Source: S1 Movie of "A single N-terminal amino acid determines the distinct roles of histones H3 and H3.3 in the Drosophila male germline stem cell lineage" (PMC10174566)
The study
The authors express tagged histones H3 and H3.3, normal or with amino acid 31 swapped between them, in the early germline of Drosophila testes, and follow how older and newly made histones behave in male germline stem cells (GSCs).

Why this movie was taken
It is the wild-type H3 case. A nos-Gal4-driven transgene is switched by heat shock from H3-EGFP to H3-mCherry, so EGFP marks old H3 (made before the switch) and mCherry marks new H3. Adult testes were dissected and imaged live on a spinning disc confocal, 22-30 h after heat shock, to catch the second mitosis after the switch. Panels, left to right: merge (old green, new red), old H3 alone, new H3 alone (both grey). Each frame is reconstructed from 10 optical sections 1 µm apart; frames are 5 min apart. The printed clock is in minutes, with zero at metaphase, running from -35 to 05. Yellow asterisk: hub (the niche). The coloured dashed outlines are not explained in the caption. Scale bar 5 µm.

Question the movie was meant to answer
How are old and new H3 distributed in a GSC as it goes through division?

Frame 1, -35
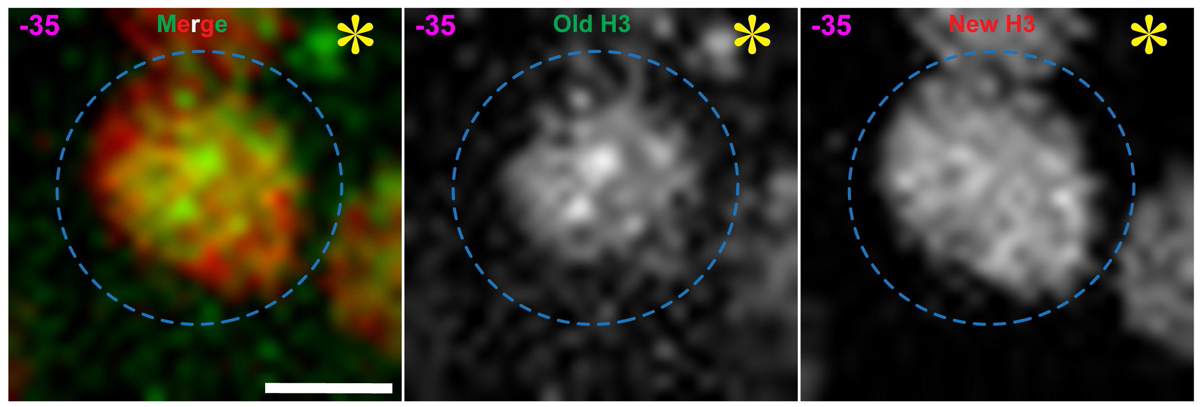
The cell is a male germline stem cell at the tip of the testis, held beside the hub (asterisk), whose signals maintain stem-cell identity. Such a cell normally divides away from the hub into one daughter that stays a stem cell and one gonialblast that goes on to differentiate. H3 is deposited mainly during S phase, when parental histones are recycled behind the replication fork and newly made ones fill the gaps. After the heat-shock switch, EGFP therefore reports H3 that has persisted on chromatin, and mCherry reports H3 made since. By the second mitosis new H3 should have been built in by replication, and earlier work on these stem cells found old H3 retained preferentially by the self-renewing daughter. The movie tests how the two pools are arranged on the chromosomes and then divided.

At 35 minutes before metaphase, the cell is probably in late G2: its chromatin still fills a large, rounded nucleus, with no separate condensed chromosomes. Both pools share this nucleus but are not evenly mixed. New H3 extends through it to the edge, whereas old H3 is weaker at parts of the periphery and concentrated in two strong interior foci, possibly compact heterochromatin. Neighbouring nuclei also carry new H3. The dashed circle presumably marks the stem cell.

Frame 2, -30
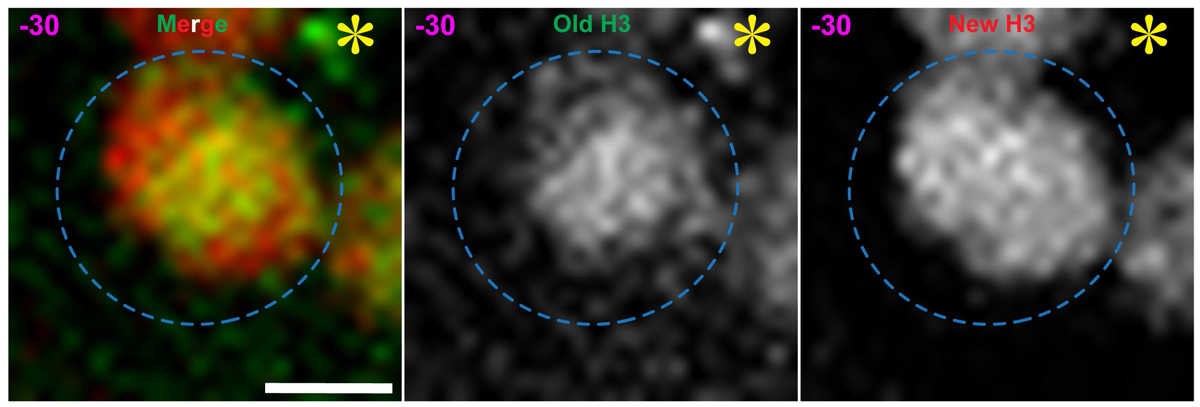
The stem cell has not visibly entered mitosis: its chromatin still fills a rounded nucleus, with no separate condensed chromosomes, so it is probably still in late G2. The uneven arrangement of the two histone pools persists. Old H3 remains strongest in the nuclear interior, while new H3 reaches further out, leaving a rim enriched in new H3 that is clearest on the side away from the hub. Seeing this twice makes it more likely that the pools occupy partly different chromatin territories, although weak EGFP at the edge would exaggerate the difference.

The two strong old-H3 foci are gone, replaced by a finer, more even grain. Five minutes is short for H3 to be exchanged out of compact chromatin, so the nucleus probably turned or those regions moved within the imaged depth, or the foci were partly noise. My earlier suggestion that they were heterochromatin is therefore weakened.

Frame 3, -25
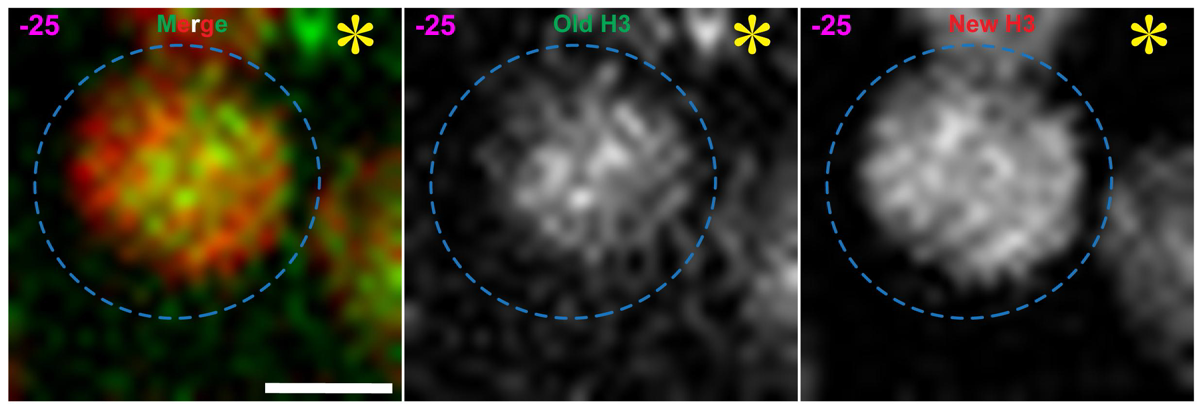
The stem cell shows no clear step toward mitosis: its chromatin still fills one nucleus with no individual chromosomes, and the area occupied by each histone pool has barely changed, so late G2 remains the likeliest stage. New H3 appears in short streaks rather than grains, as it might if condensin were starting to gather chromatin into coarse domains, but its contrast is no higher than five minutes earlier, so this is not evidence of condensation. Old H3 has regained a few bright interior clumps. The nucleus has become rounder, which could reflect rounding before division or simply rotation.

The separation of the two pools is steadier than their texture. For a third time point, new H3 reaches the nuclear edge away from the hub, where old H3 is faint, while the old-H3 clumps stay in the interior and toward the hub side. The changing positions of those clumps give no support to following any one of them as a fixed heterochromatin domain.

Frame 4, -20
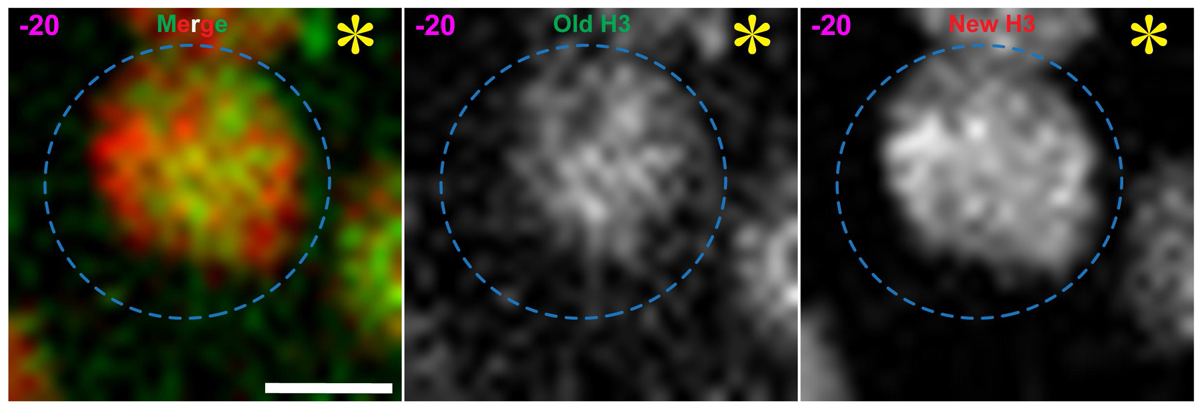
The stem cell's old and new H3 now look more distinctly separated, although it still has one undivided chromatin mass and no individual chromosomes. New H3 has become concentrated in a bright patch at the nuclear edge away from the hub and also marks the opposite flank, while old H3 is very faint under the patch, weak at that flank, and stays mainly interior. Weak EGFP alone would not explain this well: if the pools were mixed in proportion, the patch richest in new H3 should also be among the richest in old H3, yet it holds less old H3 than other chromatin equally close to the edge. The two therefore probably occupy partly different chromatin, in line with earlier work on these stem cells, in which old and new H3 overlap in mid G2 and start to separate in late G2 (PMC9134767).

Chromatin gathering at the nuclear envelope, as in early prophase, could build such a patch in five minutes, as could nuclear rotation; new synthesis is less likely, since most H3 is deposited in S phase. The new-H3 streaks gave way to rounder spots and the old-H3 clumps to finer grain, which again makes the fine texture a poor guide to condensation.

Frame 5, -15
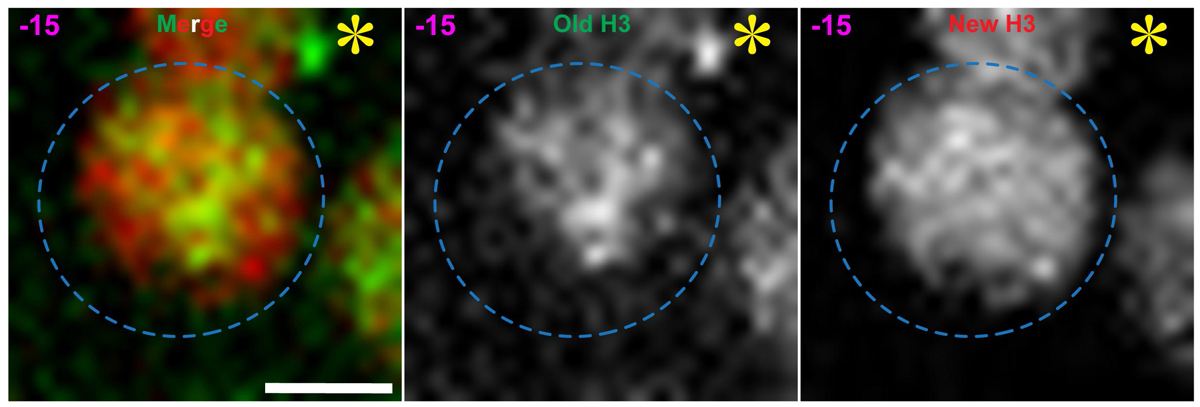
The stem cell's chromatin is still one rounded mass with no separable chromosomes, so even 15 minutes before metaphase the cell is probably only in late G2 or early prophase, and most visible compaction is still to come. Within that mass, old H3 has gathered into a bright interior cluster on the side farther from the neighbouring nucleus that touches the stem cell. New H3 under the cluster is at the level expected for the nuclear interior, neither raised in step with old H3 nor depleted. A small new-H3 focus at the nuclear edge has almost no old H3, but old H3 is weak along most of that edge.

The large new-H3 patch has broken into a looser mesh, and old H3 now reaches closer to that side of the nucleus. The two pools are therefore less clearly separated than five minutes ago: at a given depth in the nucleus, their fine patterns look unrelated rather than complementary. That patch was not a lasting step of condensation, as I had suggested it might be; rotation or chromatin movement through the imaged depth is more likely. The old-H3 cluster could prove equally brief.

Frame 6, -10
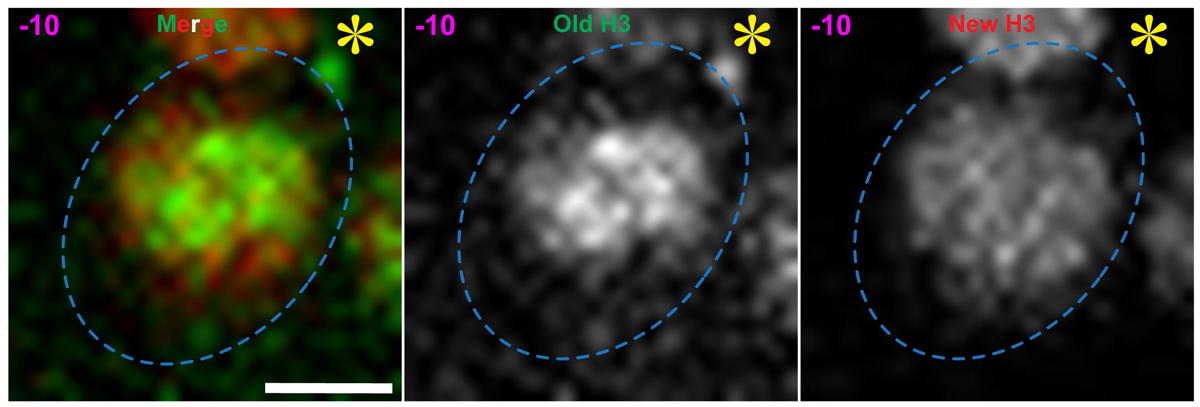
The stem cell has probably entered prophase. Old H3 has drawn together into several bright, thick clumps in the nuclear interior, as expected when condensin packs chromatin more densely. EGFP-tagged H3 is no longer being made from the switched transgene, and its summed signal in the cell has hardly changed while its area has shrunk, so this brightening more likely reflects compaction than added protein. Separate chromosomes are still not resolvable.

New H3 has not gathered to the same degree. It has dimmed by about a third and forms a mesh that extends past the old-H3 clumps, especially on the side away from the touching neighbour. That neighbour has dimmed too, though less, so part of the loss may come from focus. Old-H3-rich chromatin may be condensing ahead of new-H3-rich chromatin: in fixed stem cells of this kind washed free of unbound histone, old-H3-rich regions condense earlier and new-H3-rich regions stay looser but contain DNA (PMC9134767). Some unincorporated new H3 in the nucleoplasm could also widen the mesh. The single old-H3 cluster seen at -15 did prove brief. The outline, if it traces the cell, now lengthens roughly along the hub axis, but the frames show no spindle or membrane to confirm that.

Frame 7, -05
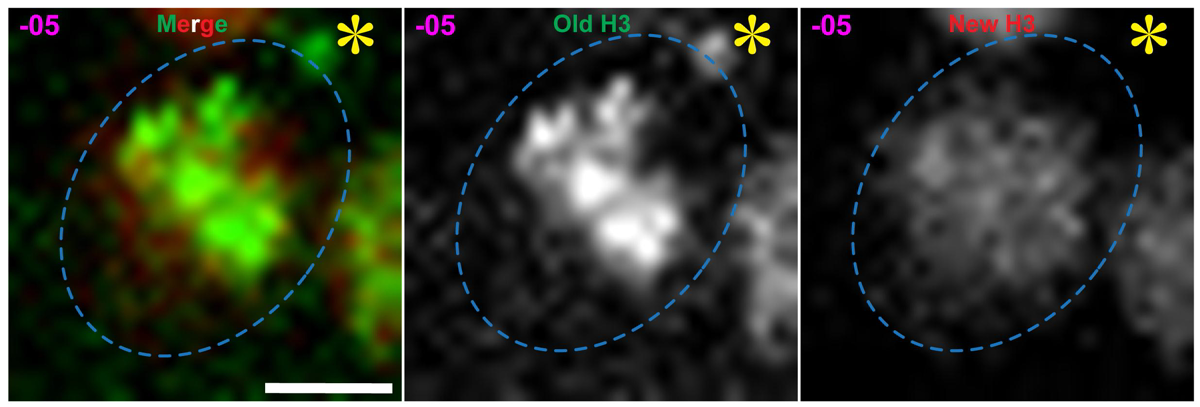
The stem cell has passed into what is probably prometaphase. Its old H3 now marks thick, compact chromosome masses drawn into an uneven band across the cell, with short prongs, probably chromosome arms, still projecting from the end nearer the nucleus that touches the stem cell. Old H3 has cleared from the hub-facing part of the former nucleus, as expected if condensation and kinetochore microtubules are gathering the chromosomes. The band lies roughly across the line to the hub, an orientation that would send one daughter toward the niche and one away, though no spindle is visible.

New H3 has not followed. It has dimmed further and stays as a diffuse cloud about 6.5 µm across the band, where old H3 spans only about 4 µm, with no clear enrichment over the old-H3 masses. The cloud stays within about the area of the former nucleus rather than filling the cell. It can be read in two ways. Looser chromatin rich in new H3 may lag behind in condensation, as reported in these stem cells even after unbound histone was washed out; free new H3 may also add to the cloud, which the same work suggested for live cells (PMC9134767), perhaps held by a remnant nuclear or spindle envelope. This frame cannot apportion the two, and peripheral new H3 that condenses later remains possible.

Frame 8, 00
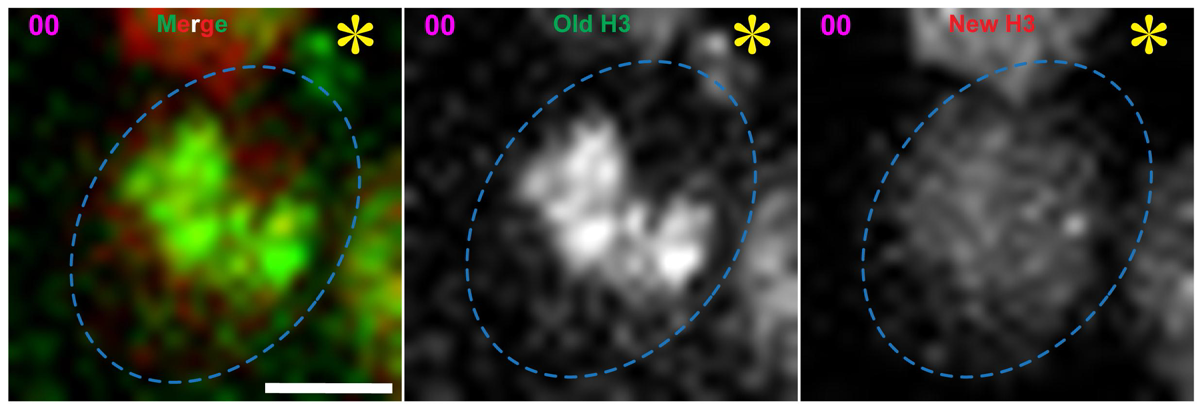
The stem cell has reached metaphase by the clock, with its chromosomes gathered around the division plane but not in a tight plate: the old-H3 band is as long and as broad as five minutes earlier. Old H3 marks two thick masses, a larger one on the side of the nucleus that touches the stem cell and a smaller one on the opposite side, joined by fainter chromatin. The long prongs have been drawn in, probably as chromosomes finished congressing, while short projections on the hub-facing side may be arms trailing out of the plate. Both masses lie along the plate rather than on opposite sides of it, so this is not sister separation; they are more likely groups of chromosomes, or a tilted plate.

New H3 still forms a diffuse cloud around the chromosomes, extending past them toward the hub and away from it, and is only a few percent richer over the old-H3 masses than a chance placement would give. One small new-H3 spot overlaps the smaller mass, but could be noise. Loosely condensed new-H3-rich chromatin, a free pool, or both would give this picture, and either could hide the new H3 on the chromatids. How either pool is shared must await anaphase.

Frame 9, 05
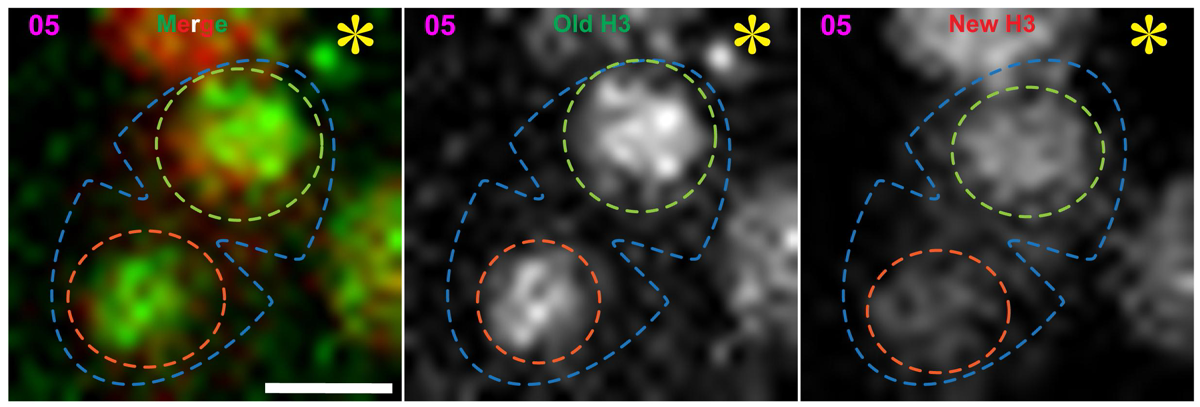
The stem cell has segregated its chromosomes into two sets about 8 µm apart, one beside the hub and one displaced away from it, so the metaphase orientation did place one daughter at the niche. Both sets are already rounded, suggesting telophase. Anaphase itself fell between frames. The outline narrows between the daughters, consistent with cytokinesis, though no membrane is labelled.

Old H3 is unequal: the hub-side set, presumably the future stem cell, holds about 1.6 to 2 times as much as the presumptive gonialblast set, mostly because it is larger and only partly because it is brighter. This fits retention of more old H3 by the stem cell, although depth or faster decondensation near the hub could contribute.

New H3 has fallen to well under half its metaphase level between the sets and has gathered over them, by nuclear re-import, chromatin binding or both. It is even more unequal, about 2.4 to 3 times as much on the hub side, and barely stands out over the gonialblast set. The ratio of old to new H3 is therefore higher in the gonialblast, so this frame shows the stem-cell side taking more of both pools, not a preference for old over new. Earlier live imaging found about 1.5-fold more total tagged H3 going to the stem-cell side in these divisions (PMC9134767), which could raise both. Unequal re-import by nuclei re-forming at different rates could exaggerate the new-H3 difference, so mCherry is the less certain measure of chromatin inheritance.

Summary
Signals from the hub maintain this male germline stem cell, which divides to place one daughter at the niche and one away from it. From -35 to -15 both histone pools filled a rounded nucleus, probably in late G2 or early prophase. New H3 reached parts of the edge where old H3 was faint, but the finer texture kept changing and the pools looked clearly complementary only at -20. At -10 old H3 drew into thick clumps without gaining total signal, and by -05 it marked compact chromosome masses in a band across the hub axis, as expected from condensation and congression. New H3 meanwhile dimmed to about half and stayed as a diffuse cloud within about the area of the former nucleus, from looser chromatin, free histone or both. The chromosomes stayed near the division plane at 00. By 05 they had separated into two rounded sets, one beside the hub; anaphase fell between frames. Both old and new H3 were more abundant in the hub-side set, new H3 more unequally than old.

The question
The movie answers partly. Old H3 stays on the chromosomes through division (-10 to 00) and ends up unequal at 05, with about 1.6 to 2 times as much in the presumptive stem cell. This fits retention of more old H3, but it rests on one cell and one post-division frame without a DNA reference, so depth and compaction remain possible contributors. New H3 is mostly diffuse at -05 and 00, and at 05 it favours the hub side about 2.4- to 3-fold. The old-to-new ratio is therefore higher in the gonialblast, and the displayed frames do not show new H3 going there; unequal nuclear re-import and display scaling could distort that ratio. Other work is divided: live imaging found about 1.5-fold more total tagged H3 on the stem-cell side (PMC9134767), while a group using endogenously regulated H3.1 reports symmetric segregation (PMC12993950). Metaphase cannot show the sister chromatids' composition, and no frame captures anaphase.

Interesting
First, new H3 may mark chromatin that condenses later. Old H3 compacted from -10 while new H3 stayed diffuse, as described in these stem cells even after unbound histone was washed out (PMC9134767). In this study's movie of a symmetrically dividing spermatogonial cell, new H3 traced the chromosome band by -05, so the tag can mark mitotic chromosomes. A free pool could still make up part of the cloud; photobleaching recovery during mitosis, with a live DNA label, would measure it. I am moderately confident in the lag.

Second, the daughter nuclei may rebuild at different rates. At 05 the hub-side set is larger and has more new H3, so it may decondense or resume import earlier. I am moderately unsure, since unequal inheritance or depth could look similar. Faster imaging with lamin, an import reporter and a DNA label would separate these.

Third, the pools may occupy partly different chromatin before mitosis. New-H3-rich edges recurred from -35 to -15, but apart from -20 the fine patterns at a given depth looked unrelated rather than complementary, so this movie alone gives low confidence. Swapping the fluorophores, and super-resolution imaging of extracted nuclei with heterochromatin markers, would test it.

